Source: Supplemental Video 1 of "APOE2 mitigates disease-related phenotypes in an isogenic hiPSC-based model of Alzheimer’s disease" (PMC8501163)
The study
The authors compare matched human induced pluripotent stem cell lines that differ only in APOE genotype (APOE3 or APOE2), most carrying familial Alzheimer's disease mutations. The lines are differentiated into mixed neural cultures, then magnetically sorted by the surface protein CD44 into astrocytes (CD44-positive) and neurons (CD44-negative).

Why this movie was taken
It is part of checking the functional identity of the sorted populations. The cells are from the APOE3/3 line with the APP V717I mutation. They are loaded with the calcium dye Fluo-4-AM (green, brighter when calcium rises); no stimulus is described. Two clips appear one after the other, labelled "APP V717I E3/3 ASTROCYTE" first and "APP V717I E3/3 NEURON" at the end. Widefield fluorescence, 20x objective, one image per second for 300 s. The printed clock, apparently min:s, reads 00:00 in the first frame and 04:59 in the last; it presumably restarts for the second clip. A white arrow in the astrocyte clip is not explained. Dye loading differed: 0.5 µM, 15 min for astrocytes; 1 µM, 30 min for neurons. No scale bar is visible.

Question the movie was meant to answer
What spontaneous calcium activity, if any, does each sorted population show over time?

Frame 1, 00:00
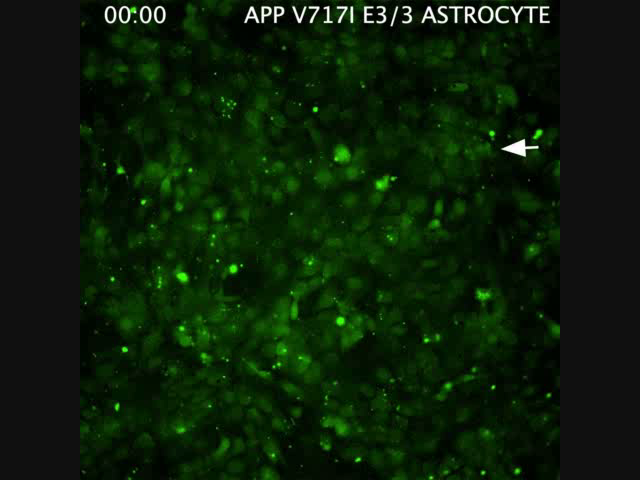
The CD44-sorted astrocytes form a crowded, nearly continuous sheet, dimly lit by Fluo-4. The dye enters as an ester, is trapped once cellular esterases cleave it, and brightens when it binds calcium. Astrocytes do not fire trains of action potentials. In other preparations, their calcium signals arise largely when ATP or transmitters act on G-protein-coupled receptors, raising IP3 and opening IP3 receptors on the endoplasmic reticulum. SERCA pumps then refill the store, so a transient typically lasts seconds to tens of seconds, slow enough for one image per second. IP3 passing through gap junctions, or released ATP, can recruit neighbours into a wave. With no stimulus described, the recording asks whether these cells generate such signals by themselves.

At this moment most cells look to be near resting calcium, with faint, broad, overlapping bodies and no group of neighbours standing out together. A few cells are brighter, but one frame cannot separate a transient from heavier dye loading or a thicker cell, because Fluo-4 is not ratiometric. The compact, intense round bodies are probably rounded, stressed or dying cells or debris, and the clustered puncta may be dye trapped in organelles. If so, they should stay steady while signalling astrocytes rise and fall.

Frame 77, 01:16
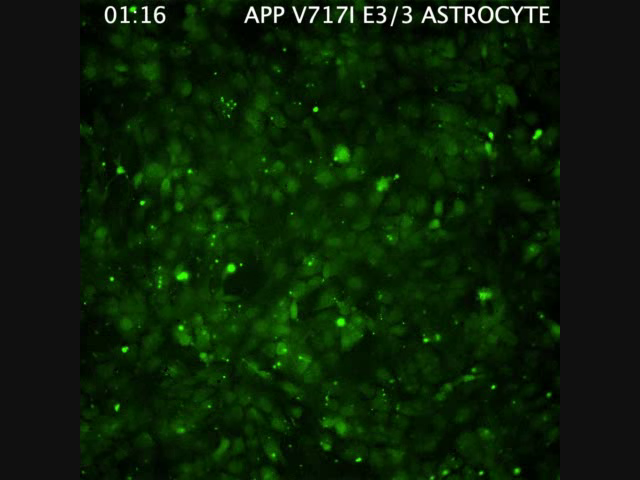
Several single astrocytes are producing spontaneous calcium transients while most of the sheet stays near rest. The small cell beside the arrow brightens within about 4 s at 00:18 to 00:20, takes some 40 s to fall back to baseline by about 01:00, and rises again from 01:08 to a second peak at 01:16. The arrow evidently marks this cell. Two peaks about 56 s apart, a fast rise and a slow decline fit IP3-driven store release followed by SERCA refilling, after which the store can discharge again. That mechanism is inferred; calcium entry across the plasma membrane could contribute.

Other cells keep their own time. A second, elongated cell nearby is bright at 00:00, recovers by 00:12 and gives a weaker rise at 01:08. On the far side of the sheet, a slender cell lights up at 00:20, partly recovers, and brightens again around 01:00. The cells between them do not light up in sequence, so there is no sign of a spreading wave. A focus shift is unlikely, since bodies touching the active cells hold steady. The round bodies and puncta stay bright, supporting the view that they are not signalling.

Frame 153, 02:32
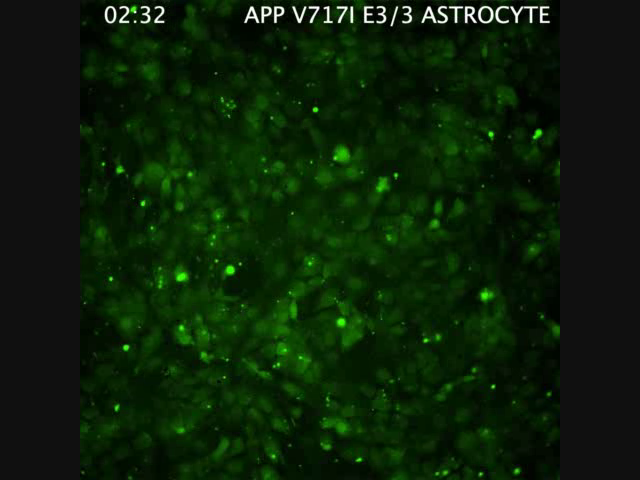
The strongest astrocyte transient so far occurs at the arrow. The arrow moves to a new region at 01:38, and at 01:46 to 01:48 the cell at its tip brightens about five-fold within roughly 4 s, then is back at rest by 02:00. A fast, whole-cell rise with recovery in about 10 s fits regenerative opening of IP3 receptors followed by quick clearance, though the receptors are not reported here. A fainter cell beside it begins to rise earlier, near 01:34, peaks as its neighbour fires, and recovers by about 02:15. Two neighbours active in turn could mean IP3 or ATP passing between them, or coincidence; the signal goes no further.

Elsewhere, the first oscillating cell ends its second transient by about 01:26, shorter than its first, and then stays quiet. The elongated cell near it gives its largest rise, from about 01:38 to 02:15. Another cell, beside a lobed bright body, starts a slow climb at about 02:08. The arrows therefore seem to flag active cells, but not all of them. Irregular timing is expected if store release is triggered partly by chance. Activity remains scattered among single cells or a pair, with no wave crossing the sheet.

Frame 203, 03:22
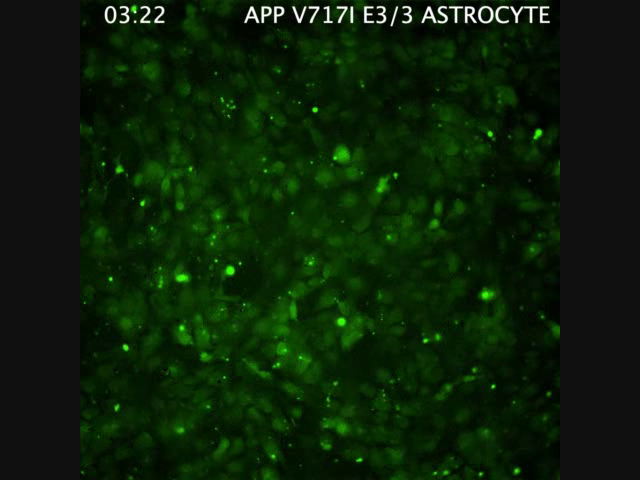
The astrocytes are quieter, but at least one is holding a slow calcium rise. The oval cell that began climbing at about 02:08 pauses near 02:40, peaks around 02:55 to 03:05 at nearly twice its resting signal, and is declining by 03:22. It brightens as a whole cell without shifting and its neighbours stay steady, so movement is unlikely. An event lasting more than a minute suggests prolonged IP3 production or continued calcium entry rather than one brief discharge of the store; this is a guess. In mouse striatal slices, spontaneous astrocyte transients can likewise last up to about 200 s and depend largely on IP3 receptors and the store (PMC3893197). The elongated oscillating cell adds two weaker rises near 03:00 and 03:10, while the first oscillating cell stays at baseline.

No group brightens in sequence. In most other cells, pumps are presumably keeping calcium low; whether they could respond is not tested. The compact bright bodies stay bright while a few change outline, and puncta beside the gap in the sheet shift position. That suggests slow movement of loosely attached, possibly stressed cells rather than signalling; the slim process by the gap keeps its brightness.

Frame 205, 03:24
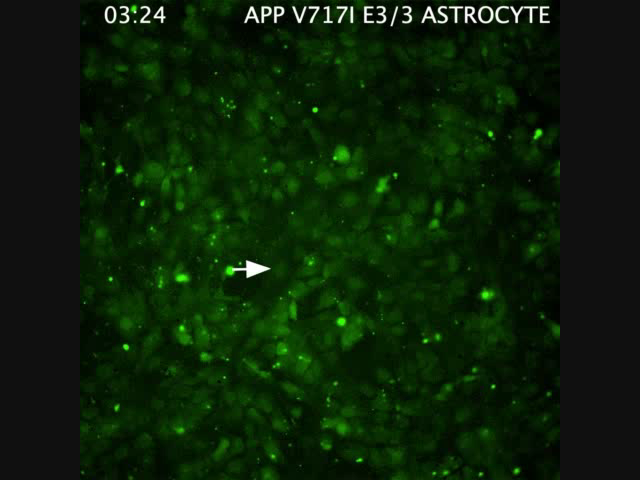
The astrocytes did not visibly change their calcium over these two seconds: most of the sheet stays near rest, and the oval cell with the slow rise is still recovering. The arrow has returned and now points at dim cells beside the gap in the sheet, where Fluo-4 shows no clear rise yet. If the authors are again flagging an active cell, it is either still at baseline or its signal is too faint to separate from the overlapping cells around it. The earlier arrows appeared before the cells they marked lit up, so an IP3-driven event could still be coming here, but that is a guess until the signal rises and falls.

The slim process by the gap and the compact round bodies remain steady, as expected if they are not signalling.

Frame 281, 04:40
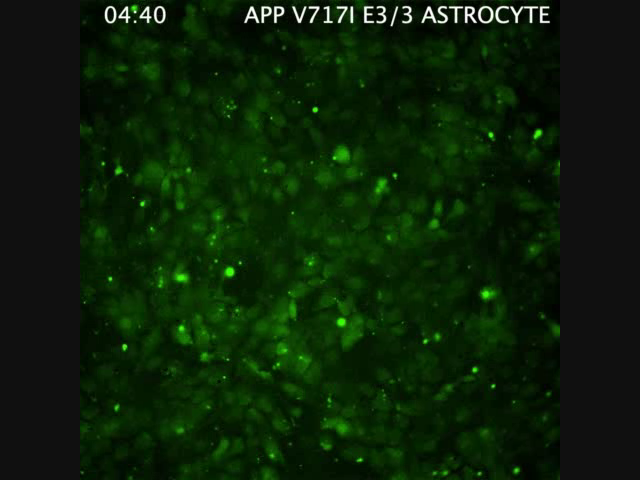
A faint astrocyte at the arrow tip produces a small calcium transient. From about 03:48 an oval patch beside the gap brightens by roughly a fifth and is back at baseline by about 04:00; the arrow disappears at about 04:10. The true change is probably larger, because in widefield the overlapping cells add steady background light. The timing again fits brief store release and rapid clearance, though the source is not shown.

Other cells remain active independently. The elongated oscillating cell stays raised from about 03:34, peaks near 04:00 and recovers by 04:10. The slow oval cell finishes its two-minute event at about 04:10. The slender cell that was active in the first minute brightens again from about 04:20 and fades by 04:38. Finally, a broad cell touching the small angular cell near a bright round body starts to rise at 04:38. The same cells firing again after long pauses suggests that some astrocytes are more excitable than others, perhaps through more IP3 production or fuller stores. Still, their neighbours do not follow in sequence, so no wave is evident. The angular cell itself holds steady, and the sheet's overall brightness does not fall, giving no sign of bleaching or a shared calcium change.

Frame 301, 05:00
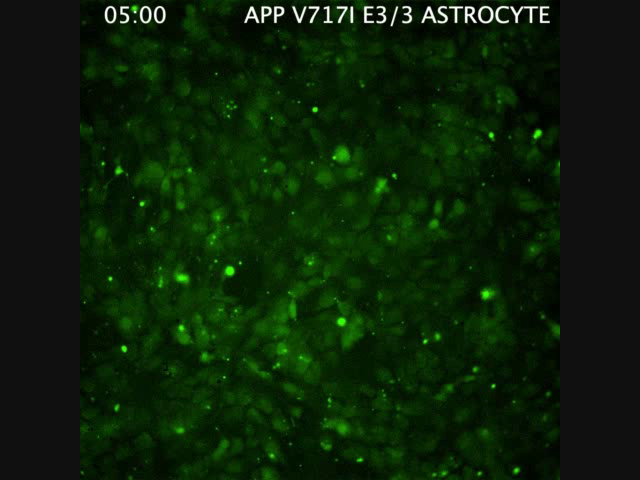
One small transient ends as the astrocytes finish their five-minute recording. The broad cell beside the angular cell and the bright round body peaks at about 04:42, some 25% above its start, and is back near baseline by 05:00. Its rise took only a few seconds and its fall about 15 s, as expected if a short release is followed by uptake into the store. The rest of the sheet is quiet, no neighbours brighten in sequence, and overall brightness is steady. One compact bright body shifts slightly and another looks smaller, consistent with loose, possibly stressed cells rather than signalling.

Across the clip, at least eight astrocytes showed transients, several of them more than once, lasting from about 10 s to two minutes. All three arrows marked a cell that fired. Events were unsynchronised and almost always confined to single cells, which fits occasional IP3-driven store release with too little IP3 or ATP spreading to recruit neighbours, though neither was measured. Slow, sparse signals are compatible with astrocyte identity but do not prove it; the neuron clip should provide the comparison.

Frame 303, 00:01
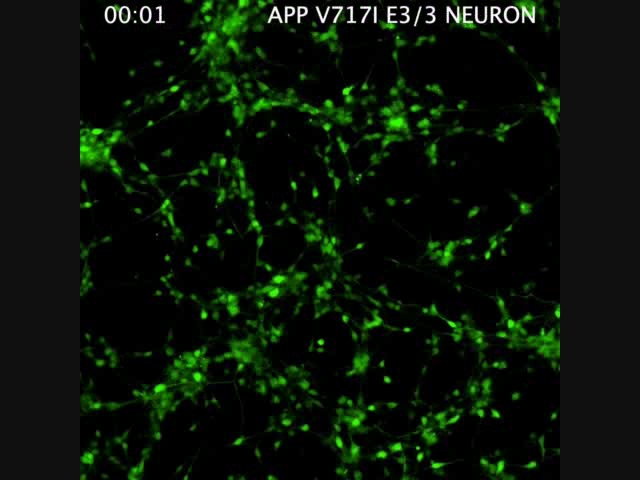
The CD44-negative neurons now replace the astrocytes; this is a separate culture, so the difference is not a calcium response. Instead of a continuous sheet, these cells have small, compact bodies gathered in clusters and strings, joined by thin processes across cell-free gaps. That layout fits neurons, whose somata clump while neurites bundle between them, though shape alone cannot exclude progenitors in a fraction defined by lacking CD44.

The somata are much brighter than the astrocytes, but they received twice the Fluo-4 for twice as long, so this does not show higher resting calcium. Brightness also varies between somata, which a single view cannot assign to activity, dye load or thickness.

If these neurons fire, action potentials should open voltage-gated calcium channels, giving abrupt rises that decay over about a second or more. At one image per second, bursts should show but single spikes may be missed. Synaptic coupling could make neighbours flash together; nothing here tests that yet.

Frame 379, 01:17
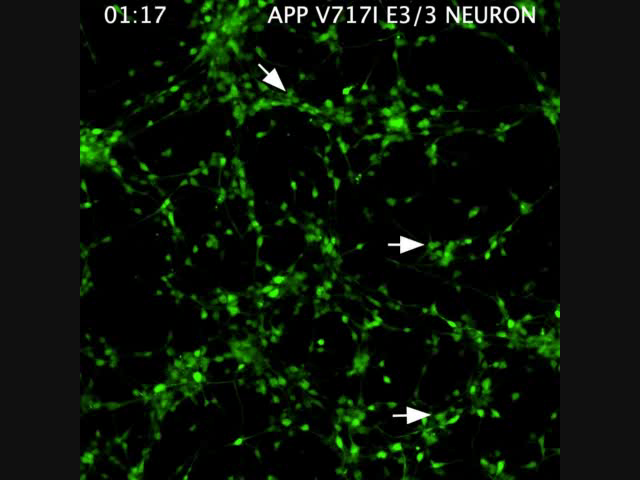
Several neurons show spontaneous calcium transients, each on its own schedule. In one cluster, a soma brightens sharply at 00:09 to 00:11 together with its two processes, then takes about 30 s to recover; an arrow is placed on it only at 01:17. A fast rise through soma and neurites with a slow decay is what a burst of action potentials opening voltage-gated channels would give, although store release could add to it. A soma in another cluster peaks at the same moment but decays faster, and a third, in the upper part of the culture, jumps at about 01:05.

At the arrow that appears at 00:15, one soma brightens and dims repeatedly, for example at 00:11, 00:23, 00:39 and 00:47, while the elongated soma beside it stays constant. That cell is probably firing in bouts. Somata at the arrow that appears at 00:25 rise more modestly around then.

No cluster flashes as a unit and overall brightness shows no pulse, so there is no sign of network bursting. In cultured iPSC-derived cortical neurons, synchronised bursts appeared only after 10 to 13 weeks (PMC4870631), so immature synapses may explain this. A few neurites brighten for tens of seconds from about 00:25, which could be calcium or a small focus shift.

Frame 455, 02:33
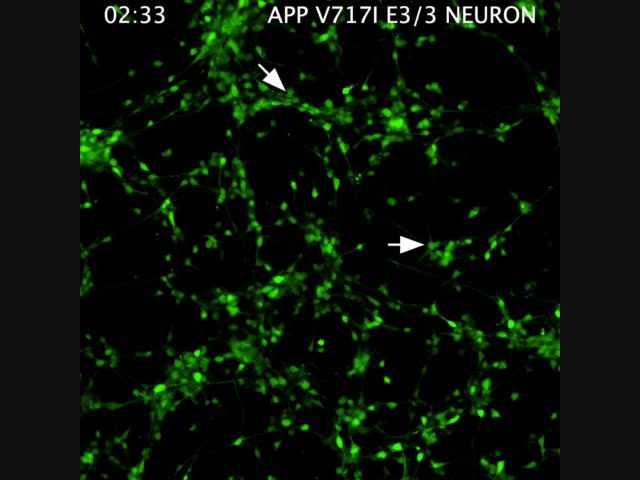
Single neurons continue to signal independently. The soma that peaked at 00:11 fires again at 01:51 to 01:53, nearly doubling within about 4 s and recovering over roughly 10 s. An isolated soma below the cluster with the latest arrow climbs slowly from just before 02:00, reaches about one and a half times its starting level near 02:20, and is still raised at 02:33. The abrupt event fits a short burst of firing that loads calcium through voltage-gated channels. The slow one fits sustained depolarisation or store release better, but neither was measured.

The repetitively active soma in the lower group keeps brightening and dimming until its arrow disappears at about 02:19, and after that too. The neuron at the latest arrow shows only weak rises, near 01:25 and 01:47, far smaller than its first event.

These events do not line up in time, and no cluster brightens together. That gives no support for strong network bursting, in which excitatory synapses would recruit many neurons at once. A lone spike may still add too little calcium to show at one image per second. The gradual, widespread dimming of the culture is more likely bleaching or dye loss than a shared fall in calcium.

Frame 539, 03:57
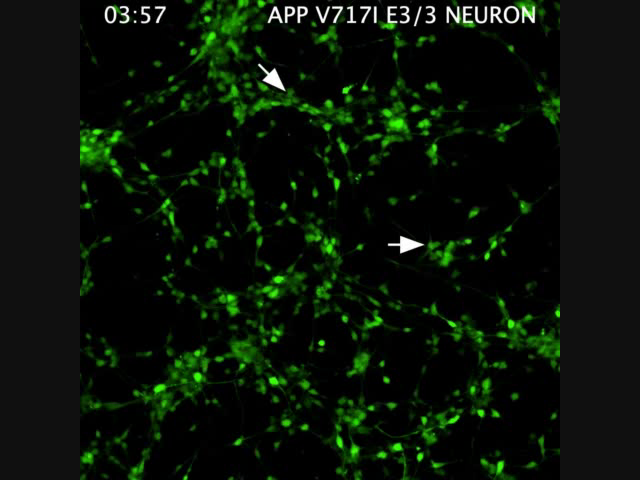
Two neighbouring neurons become active almost together. A soma beside the diffuse cluster in the lower part of the culture starts to rise at about 03:25, doubles by 03:37 and then holds a plateau through 03:57, with an attached process also brighter. Within about 4 s of that start, a soma inside the cluster jumps at 03:27 to 03:29, peaks near 03:36 at almost three times its baseline, and has largely recovered by 03:50. A synapse or shared input could link them, but one coincidence does not establish that. Other adjacent somata hold steady, so a focus shift is unlikely.

The two time courses differ. The transient fits a burst of firing followed by clearance. The plateau is too long for one action potential; prolonged depolarisation, store release or failing calcium control could sustain it. In mouse striatal slices, putative neurons also show transients of up to about 200 s that persist with action potentials blocked and depend largely on IP3 receptors (PMC3893197), so firing need not be the cause.

Elsewhere, the soma that fired at 01:53 repeats at about 02:47, 03:11 and 03:51. The cells at the two remaining arrows show only weak changes.

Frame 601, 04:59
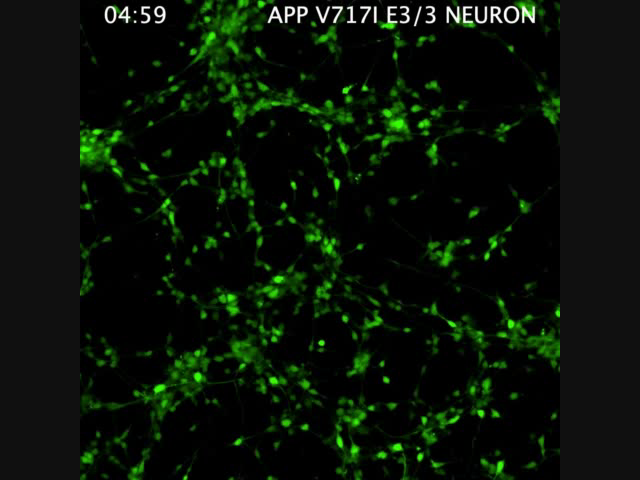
The neurons end their recording still active, each largely on its own. The soma that rose at 03:25 does not recover: it stays on its plateau through 04:57, more than 80 s, while the rest of the culture dims slightly. Prolonged depolarisation or failing clearance by pumps and Na⁺/Ca²⁺ exchange would explain this, so a stressed cell remains possible. Its neighbour in the cluster fires a second transient alone, rising from about 04:00, peaking near 04:10 and nearly recovered by 04:40. That shows it can clear calcium repeatedly, and that the pair is not tightly coupled.

The neuron marked by the arrow beside the mid-culture cluster repeats its first event: soma and processes brighten abruptly at 04:17 and decay over about 20 s, before the arrow goes at 04:33. The repeatedly active soma fires again near 04:13, and the upper soma that jumped at 01:05 does so again at about 04:35.

Across the two clips, both populations show asynchronous transients in scattered single cells, with no network burst or long-range wave. Some neuronal events rise abruptly in soma and neurites, but slow ones overlap in duration with those of the astrocytes. The calcium signals alone therefore do not establish either cell identity.

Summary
Fluo-4 reports spontaneous calcium signals in two separate cultures. The CD44-positive astrocytes form a nearly continuous sheet, mostly near rest, in which at least eight cells produced transients. The first arrowed cell peaked at 00:20 and 01:16. The second flashed about five-fold at 01:46 to 01:48 and recovered by 02:00, with an adjacent cell rising from 01:34. The third gave a small rise near 03:50. An elongated cell and a slender one fired repeatedly, and one oval cell held a rise from 02:08 to about 04:10. IP3-driven store release followed by SERCA refilling would explain these events, but was not tested. No wave crossed the sheet.

The CD44-negative neurons form clusters of compact somata joined by neurites. One fired abruptly, in soma and processes, at 00:09 and 04:17. Another fired about six times, and a third brightened and dimmed repeatedly throughout. Two neighbours rose almost together at 03:25 to 03:29: one recovered and fired again near 04:10, while the other stayed on a plateau to the end. Bursts of firing through voltage-gated channels could produce the abrupt events. The neuron culture dims slowly, probably by bleaching; the astrocyte sheet does not.

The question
Both sorted populations are spontaneously active, in scattered single cells without synchrony. Astrocyte events lasted from about 10 s to two minutes (00:18 to 05:00). Neuronal events ranged from abrupt transients decaying over 10 to 30 s to a plateau of more than 80 s (00:09 to 04:57). All three astrocyte arrows and all three neuron arrows mark places where signals changed, although the change at the upper neuron arrow is weak. Single spikes may be missed at one image per second. Unequal dye loading prevents comparison of calcium levels. Kinetics overlap, so the signals alone do not establish functional identity; in striatal slices, both astrocytes and putative neurons make slow store-dependent transients (PMC3893197). Fluo-4 loading itself induced slow calcium spikes in one type of rat neuron (PMC2835761), which is not excluded here. This movie contains no APOE2 or mutation-free line, so no genotype effect can be judged.

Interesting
1. An astrocyte flashed at 01:46, about 12 s after its neighbour began to rise at 01:34, yet the signal went no further in a crowded sheet. IP3 or ATP may have passed between just these two, or the timing may be chance. I am confident in both events and unsure of any link. Puff ATP, trace dye spread between cells, and block IP3 receptors or gap junctions.

2. Two neighbouring neurons rose within about 4 s of each other (03:25 to 03:29), but only one recovered, and it then fired alone near 04:10. I am confident in the timing. A synapse, shared input or chance could explain the start; prolonged depolarisation, stress or a non-neuronal cell could explain the plateau. Combine faster imaging with patch clamp, tetrodotoxin and synaptic blockers, then stain the same cells for neuronal and glial markers.

3. A few cells in each culture fired again and again while most stayed quiet, for example the elongated astrocyte (01:08 to 04:10) and the neuron with transients at 00:11, 01:53, 02:47, 03:11, 03:51 and 04:13. They may differ in maturity, excitability or dye load, which is a guess. A genetically encoded indicator, followed by staining of the same cells, would separate these.

